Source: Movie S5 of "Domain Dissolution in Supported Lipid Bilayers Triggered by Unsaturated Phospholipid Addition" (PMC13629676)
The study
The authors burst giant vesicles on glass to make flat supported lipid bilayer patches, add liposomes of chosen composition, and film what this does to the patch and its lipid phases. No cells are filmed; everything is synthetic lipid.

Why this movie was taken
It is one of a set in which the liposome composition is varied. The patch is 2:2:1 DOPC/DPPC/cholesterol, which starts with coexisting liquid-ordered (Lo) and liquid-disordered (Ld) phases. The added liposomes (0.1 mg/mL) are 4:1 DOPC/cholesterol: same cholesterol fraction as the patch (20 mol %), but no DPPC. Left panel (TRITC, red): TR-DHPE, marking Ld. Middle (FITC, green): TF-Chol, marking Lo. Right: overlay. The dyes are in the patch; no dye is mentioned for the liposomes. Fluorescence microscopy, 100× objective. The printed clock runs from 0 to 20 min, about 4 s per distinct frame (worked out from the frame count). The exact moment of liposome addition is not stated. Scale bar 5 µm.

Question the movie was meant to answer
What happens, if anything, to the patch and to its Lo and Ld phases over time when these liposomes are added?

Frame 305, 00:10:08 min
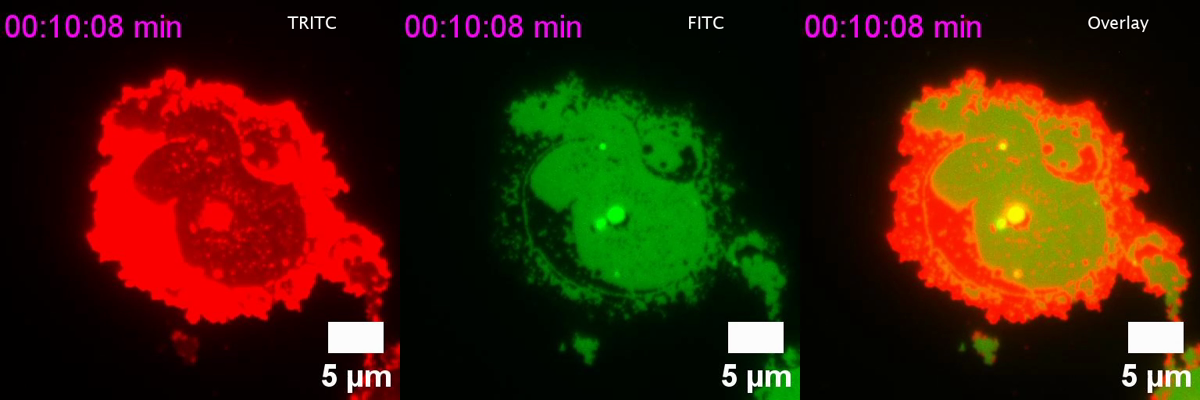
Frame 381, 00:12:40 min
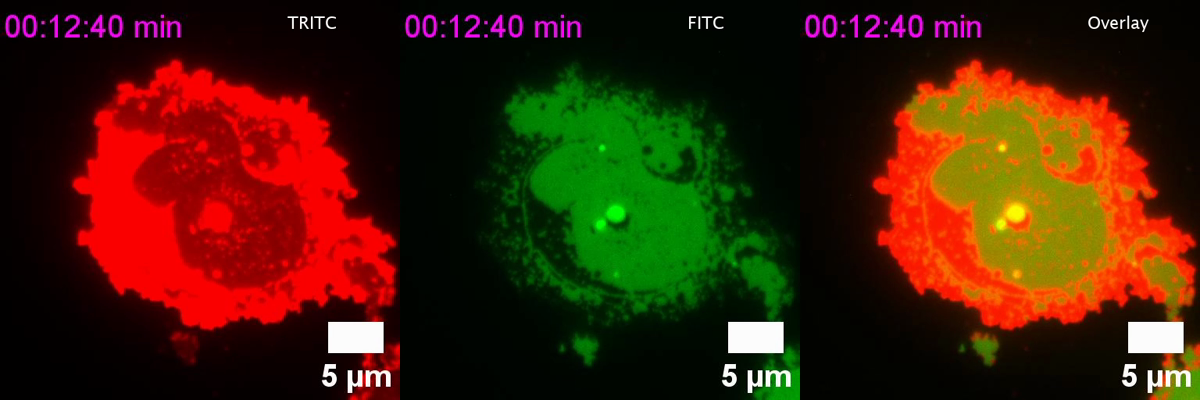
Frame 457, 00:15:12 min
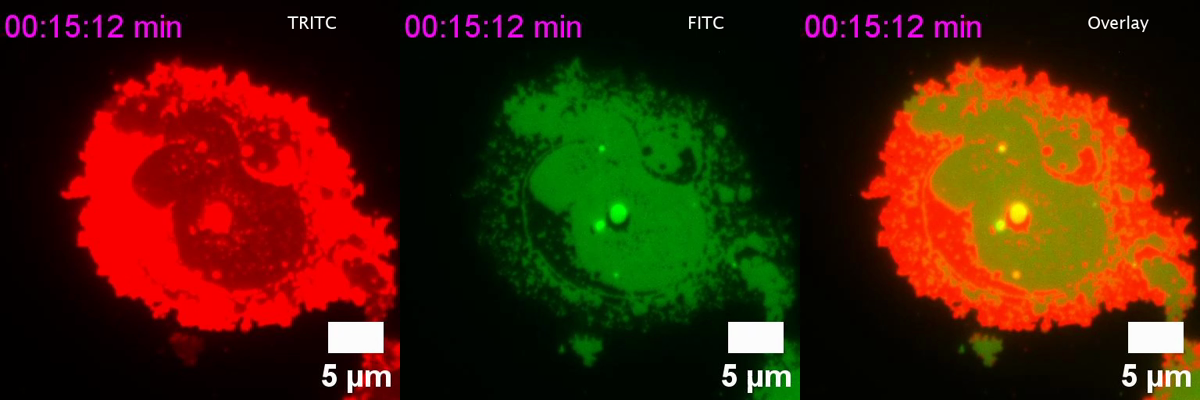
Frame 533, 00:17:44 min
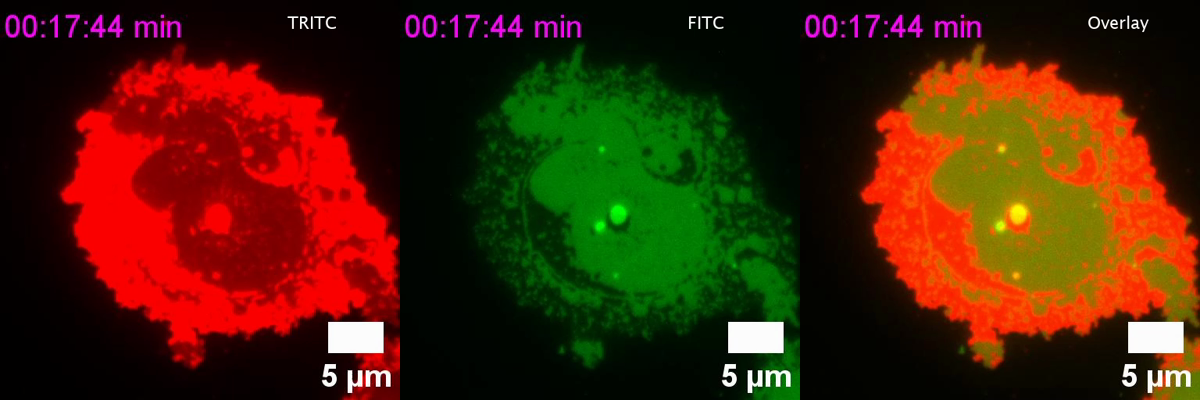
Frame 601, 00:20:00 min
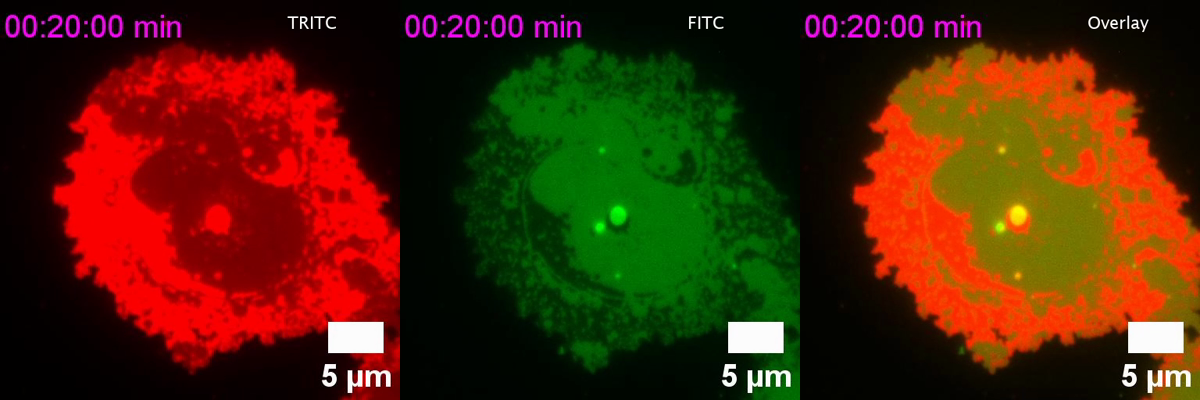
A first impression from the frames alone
TF-Chol-rich patches in the new membrane are discrete, similar in size and in places almost arrayed, perhaps seeded in bays between merging fingers. Seen: TF-Chol-rich, TR-DHPE-poor patches of about 1 µm appear at the base of the flank finger (about 11 to 13 min) and near former notches. By 16 to 20 min several squarish ones sit side by side at fairly even spacing. Established: the liposomes contain no DPPC. Inference: merging Ld fingers may trap pockets where Lo lipid collects, so front geometry would template the later domain pattern; pinning could keep the pockets from rounding or merging. They could instead be regions of late-arriving membrane with little TR-DHPE, or attached material.

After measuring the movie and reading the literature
Ordered-looking lipid islands form in new membrane
In one film of a flat lipid membrane growing outward, four micrometre-wide islands rich in the ordered-phase dye appear in the new rim, but they form no regular array and notches in the growing edge predict their positions weakly at best.

Limits first: no lipid-specific label, FRAP or height measurement exists for the new patches, no second patch received these liposomes, and Figure 10 could not be opened. Phase identity and cause are untested.

What is seen, in one patch in one movie, is that the rim grown on DOPC/cholesterol liposomes is not uniform. It carries fine TF-Chol-rich speckle and, on the right flank, four clear islands about 1.2-1.5 µm wide. All four brighten over minutes in green, which is unsaturated in the rim, stay where they form, and end nearer to the original Lo than to the Ld in both colours, though their red stays above the old Lo. Three of four first showed high red that later fell; the fourth, D, was low in red almost from first coverage. Part of the late crowd of small red holes is display, because clipped red dims and unmasks contrast.

The stronger claims do not hold. Sizes form a broad distribution among 35 patches. The apparent array is two close pairs, and spacing is no more even than random.

The proposed mechanism, bays trapping Lo lipid, looks attractive because three of four islands grow beside notches, and notch points at C and D became Lo-like. Measured, it is not supported where it was proposed. The islands overlap former bays over 8-32% of their area, against 28% for the rim. Patches are not in more enclosed places than age-matched rim (p=0.30; 0.16 without mergers), and 33 closed pockets are not clearly greener (p=0.067). Bay points beside A and B became Ld-like. A weak tendency survives: 18 pockets outside merger zones (p=0.019) and a pooled correlation of 0.05-0.10, absent on the flank and at early passages. Age, blur and repeated testing could explain it; no positive control was run. The reverse idea also lacks support: edge green does not predict later advance.

My preferred reading, about 55%, is local demixing at or just behind a slow front with domains pinned on glass; this is inference. Jagged fronts alone are not enough: S1 and S3, fed pure DOPC, were jagged without islands, and S4, fed 2:2:1 liposomes, had none. S2 and S6 were seen only briefly.

The paper reports that both phases persist and slightly enlarge here; the text read does not describe the islands. Searches found no notch-seeded Lo domains. This is a modest extension of known coexistence and restricted mobility.

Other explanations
1. Bays between fingers trap Lo lipid and template the domains (first reader), about 15%. AGAINST: on the flank, where claimed, final green does not follow concavity at front passage (z 0.5-0.7). Patch cover 0.548 vs null 0.543 (p=0.30, n=35), 0.545 vs 0.534 without mergers (p=0.16, n=25). All 33 closed pockets together: p=0.067, and only 15% exceed the Lo threshold against 17% of the rim; the two largest are not Lo-rich (-1.8, -3.4). A-D were ever bay over 0.23, 0.32, 0.08, 0.20 of their area against 0.28 for the rim. Bay points beside A and B filled with Ld-like membrane (2 of 2 sampled), while B began inside a finger. FOR: 3 of 4 islands (B, C, D) grow beside visible notches; 18 pockets outside merger zones are greener (+5.0 vs +0.1, p=0.019, one of several tests); pooled concavity r 0.05-0.10, z about 3 from non-independent times, later passages only. The sampled C notch point and D bay point themselves became Lo-like.
2. Lo at the edge slows it and makes the notch, about 10%. AGAINST: edge green does not predict later advance (r 0.019, -0.003, -0.005). FOR: it goes with small past advance (r -0.17 to -0.26) and concavity (r about 0.17), but membrane age and blur give the same sign.
3. Late membrane low in TR-DHPE, not a phase, about 12%. FOR: D's history. AGAINST: in A-C red falls as green rises.
4. Attached vesicles or debris, about 6%. AGAINST: gradual growth, plateau below old Lo, unlike the saturated bead.
5. Display or compression artefact for the four islands, about 2%; it does explain part of the late small red holes.

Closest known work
Nearest paper opened: PMC13629676 (the source). Same: this movie; Lo/Ld coexistence and enlargement with 4:1 DOPC/Chol; jagged edges; restricted domain mobility. Left as new: the description that Lo-like islands appear inside newly added rim, their timing, and the negative tests for array and notch seeding.
Not opened, openings of abstracts only: PMC10178265, gel domains in DOPC+DPPC supported bilayers localise on graphene oxide; same idea that the substrate sets domain position, but gel phase and no growing edge. PMC9097520, GUV-derived patches on glass, edge stability and intermediate stages of bilayer formation; no Lo/Ld islands at a front mentioned. PMC7474073, geometric pinning of domains on scaffolded vesicles; curvature, not planar front shape.
Seven searches of titles and abstracts found no report of front notches seeding Lo domains; this is a limited search.

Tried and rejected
Regular array: not supported, nearest-neighbour test. Patch position vs local coverage at front passage: no excess. Bay dwell vs final green: r 0.035, rotation null p=0.053; pixelwise r 0.022, and places in a bay for 2 min or more are not greener (-0.7 vs -0.44 for never bay); finger tips r -0.037, p low 0.053. Closed pockets: p=0.067 overall, 0.019 without merger zones. Pixelwise coverage vs final green r 0.074-0.078. Edge green vs concavity at the moment: z 6-9, not used because blur and membrane age give the same sign; with final green it falls to r 0.05-0.10 and disappears on the flank. Lo slowing the front: no relation with future advance. One S1 texture value (0.147) comes from a box that may cross the jagged edge; S2 texture (0.034) not inspected. Detailed views of S2 and S6 were refused for lack of calls. No positive control was run for the notch tests, so a small real effect could be missed; their nulls are weak evidence of absence.

